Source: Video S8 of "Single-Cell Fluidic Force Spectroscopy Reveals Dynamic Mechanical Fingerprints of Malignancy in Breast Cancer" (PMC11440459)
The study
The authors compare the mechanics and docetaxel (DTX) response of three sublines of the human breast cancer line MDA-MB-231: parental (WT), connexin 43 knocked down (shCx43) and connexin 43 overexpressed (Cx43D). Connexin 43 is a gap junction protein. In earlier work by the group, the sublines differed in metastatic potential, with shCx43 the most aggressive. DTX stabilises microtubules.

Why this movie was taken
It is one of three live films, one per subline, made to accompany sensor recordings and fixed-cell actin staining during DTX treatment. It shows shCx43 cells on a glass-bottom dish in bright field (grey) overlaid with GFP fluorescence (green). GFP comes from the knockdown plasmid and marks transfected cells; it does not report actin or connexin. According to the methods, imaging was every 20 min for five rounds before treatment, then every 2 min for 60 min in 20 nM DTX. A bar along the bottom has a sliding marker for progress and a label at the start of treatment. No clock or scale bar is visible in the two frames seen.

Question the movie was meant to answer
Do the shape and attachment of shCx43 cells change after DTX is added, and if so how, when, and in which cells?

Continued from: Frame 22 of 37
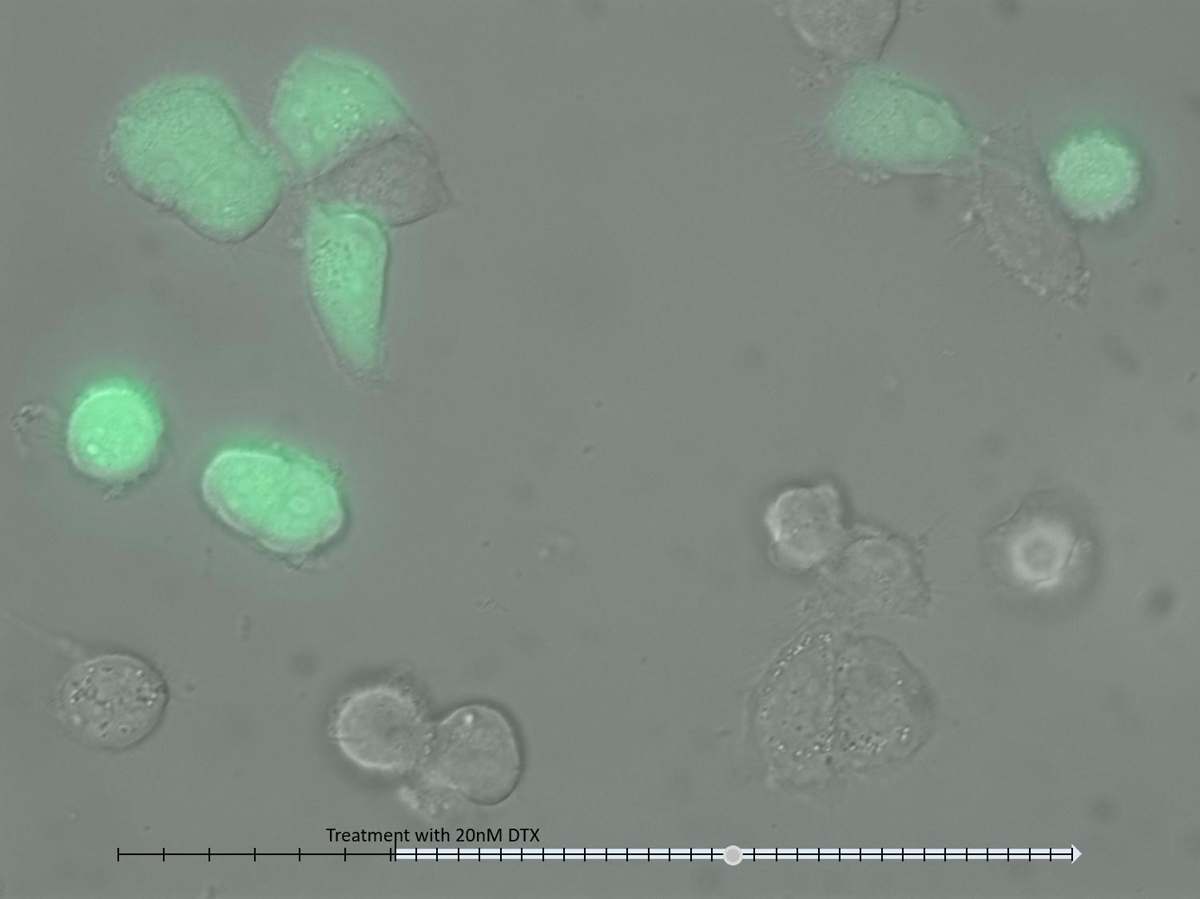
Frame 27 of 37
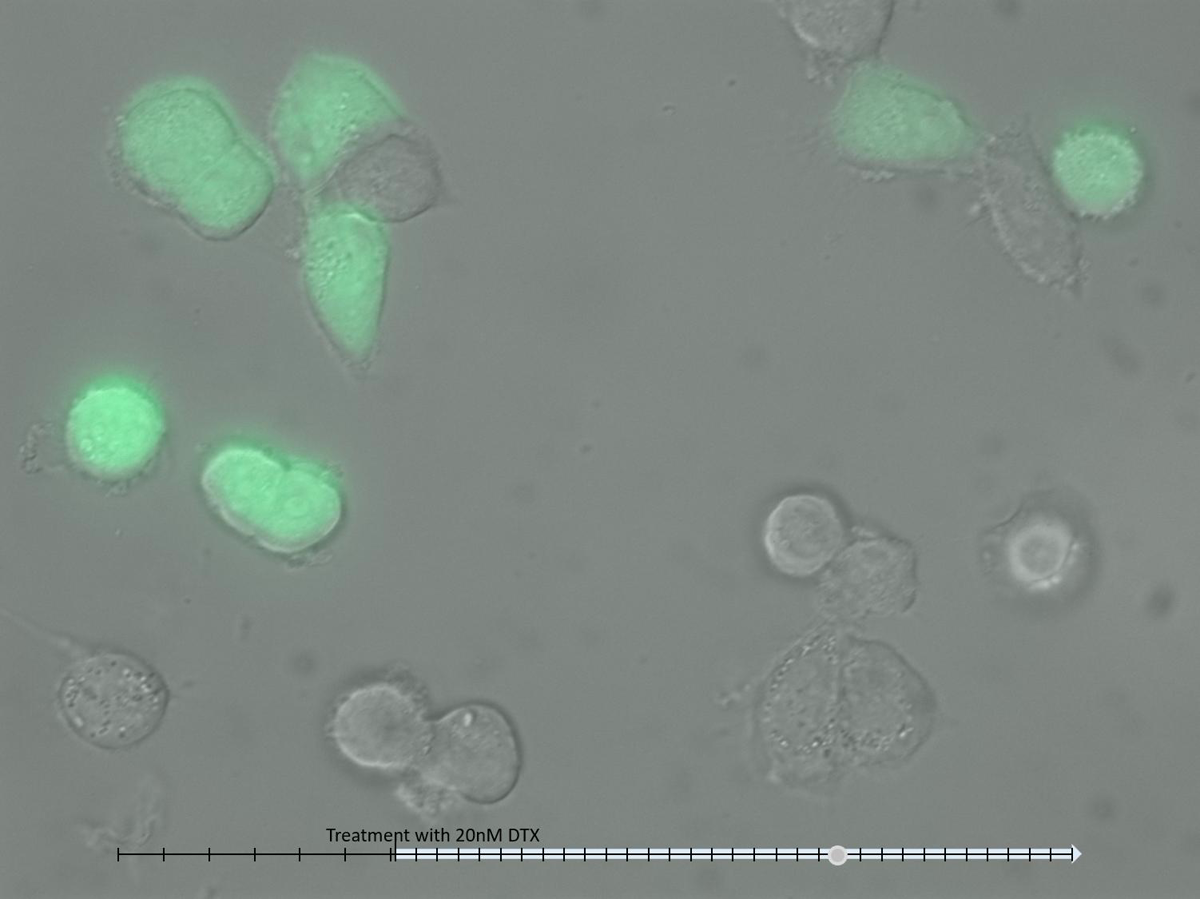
Between about 30 and 40 min of docetaxel, the cells have few long extensions left and mostly round up where they sit. The broad marked pair narrows and indents at its seam, as two cells would if each rounded while keeping their contact. This strengthens the two-cell reading. The unmarked cell tucked among the marked ones rounds its body, but its pointed outer corner only shortens and a fine spike remains, so a small outer adhesion probably still holds it. The thin unmarked cell loses its last fine strand.

The former spindle cell goes from lumpy to smooth and round within a few minutes, then holds. Its lumps were therefore reversible, more like blebs or folds being reabsorbed than progressive apoptotic blebbing.

The lobed marked cell does not stay oval: its notch reopens and deepens gradually. Shifting cortical tension in a binucleate cell, or two apposed cells each rounding up, would explain this. The tethered cell and round pair barely change, and no cell detaches. Continued cortical contraction with residual adhesion fits best, but docetaxel's share remains unresolved.

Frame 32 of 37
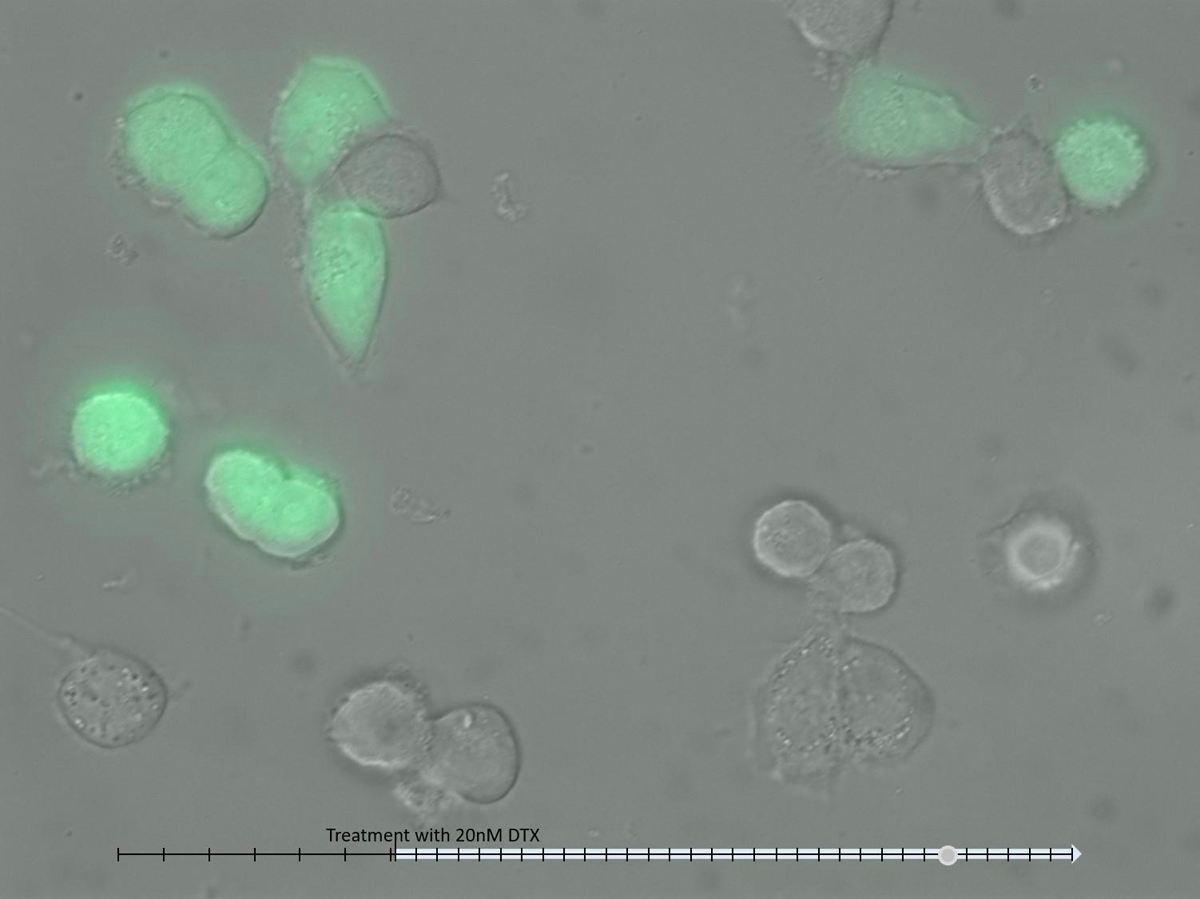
Between about 40 and 50 min of docetaxel, the contraction reaches two unmarked cells that still had angular outlines. The elongated cell beside the rounded marked cell, the same one whose bridge to the spindle cell snapped early in treatment, at first nearly keeps its length, then draws its lower tip upward over the last few minutes and ends as a compact body against that neighbour. Its lower adhesions probably yielded while the upper contact held. The marked cell on its other side now tapers to a concave point toward it, as if pulled through a surviving contact, though that cell is also losing area by its own contraction.

The small, formerly thin cell rounds within about 4 to 6 min and then stays touching the former spindle cell, so its substrate edge gave way but the cell-cell contact did not.

The tailed marked cell, the tethered cell and the granular pair stay largely as they were, so the response remains uneven and asynchronous. No followed cell detaches. Late rounding under the drug is compatible with a slow microtubule effect. The marked group's pre-drug retraction had nearly faded, so it alone explains this poorly, but light exposure and the change of medium remain alternatives.

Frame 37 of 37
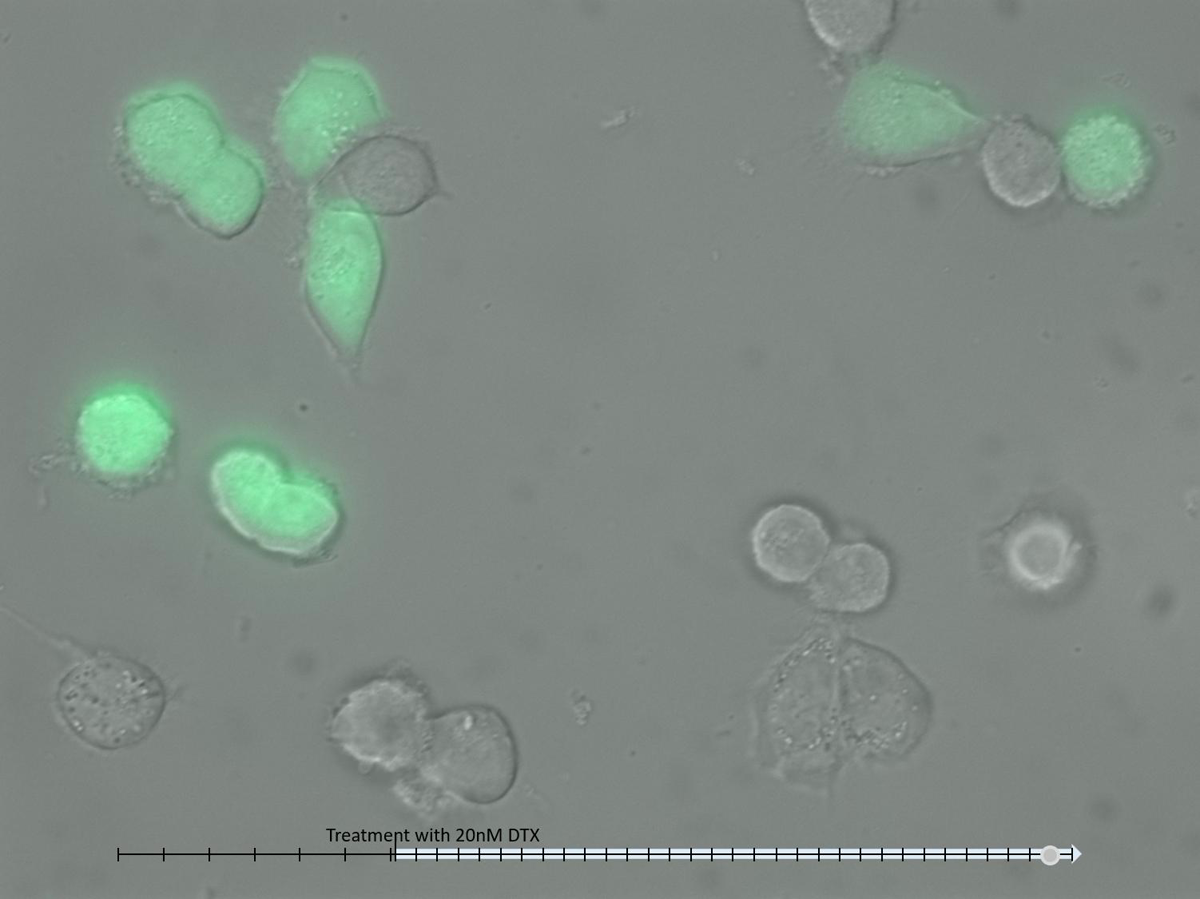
By the end of the hour in docetaxel, contraction is slower but not over: the marked group still loses about 4 to 6% of its area in these last 10 min. The unmarked cell beside the rounded marked cell draws its lower end up over several minutes and becomes nearly spherical, yet still touches its neighbours. The tapered marked cell keeps its sharp point toward it, supporting a tensioned contact. The broad marked pair indents further at its seam. A clearer line crosses the lobed cell, favouring two apposed cells, though a septum or fold is not excluded.

The long-rounded unmarked pair finally changes: one partner's margin becomes rough and pushes out a small bleb, while the other stays smooth. Cortical tension against a locally weak membrane attachment would do this, as would early damage, and the movie cannot separate them. The tucked unmarked cell keeps its fine outer spike, so a residual attachment remains. The tailed cell, granular pair and tethered cell stay attached.

Overall, shCx43 cells lose spread area unevenly, marked and unmarked alike, without visible detachment of the followed cells. Because retraction began before treatment, isolating docetaxel's contribution would need a vehicle control.

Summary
ShCx43 cells hold their shape through a balance between actomyosin pulling inward and integrin adhesions resisting it, with microtubules normally supporting extensions and holding the RhoA activator GEF-H1 inactive. Here, contraction increasingly wins, but unevenly. During roughly 100 min before drug (frames 1–6), the tethered cell, the unmarked pair and the left marked cell round up, and the upper marked group loses about a tenth of its area, mostly early. Nothing moves as drug is added (frame 7). By the first 2 min step the spindle cell collapses, and within about 6 min its bridge to the angular neighbour stretches and snaps (frames 8–10). From about 10 min the broad pair and thin unmarked cell retract (frames 12–17). From 30 to 60 min, residual extensions withdraw and the thin and angular cells become compact (frames 27–37). From the first treated step to the end, the marked group loses about a third of its area. Strands left behind are probably retraction fibres. The tailed cell and granular pair keep spread or tapered shapes. No followed cell visibly detaches. Force, adhesions and microtubules themselves were not imaged.

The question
Partly answered. Shape and spreading do change after docetaxel, in both GFP-marked and unmarked cells: one cell within 2 min, most others from about 10 min, continuing more slowly at 60 min. Attachment appears reduced at cell edges but not lost. The marked group's retraction had nearly faded before treatment and then ran several times faster, steepest at about 10 to 30 min, so something changed around treatment. The movie does not show that this was docetaxel: medium was added and imaging became ten times more frequent at the same moment. The sister films of the other two sublines also show cells rounding before drug, so baseline retraction is not special to shCx43. Unmarked cells are not proven knockdown-negative. A vehicle control imaged at the same rate is needed.

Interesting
1. Broad cell-cell contacts outlast edge attachments: the former spindle and thin cells round while touching, as does the unmarked cell between two marked cells. A narrow bridge did not: the spindle–angular contact snapped and both cells recoiled. N-cadherin, raised in this subline while E-cadherin falls (PMC6521103), could hold the broad contacts, although passive proximity is possible. Moderately sure. Cadherin staining, plus gently pulling pairs apart, would test this.

2. Taxanes can drive contraction directly: they release GEF-H1 and activate RhoA, and 10 µM paclitaxel quickly rounds MDA-MB-231 cells, while 100 nM docetaxel raises RhoA activity progressively in another line (PMC13751295). The wave from about 10 min fits this better than the collapse within 2 min, which medium addition could explain. Low confidence, since 20 nM is a lower dose. Traction force microscopy with a ROCK inhibitor, GEF-H1 depletion or vehicle would separate raised contractility from adhesion loss.

3. The lobed marked cell's notch disappears and later deepens, so the shape is reversible. Nucleolus-like discs in each half from the start argue against mitosis, leaving two apposed cells or a binucleate cell. I favour two cells, with low-to-moderate confidence, from the late dividing line. Membrane, DNA and myosin reporters in three dimensions would decide.

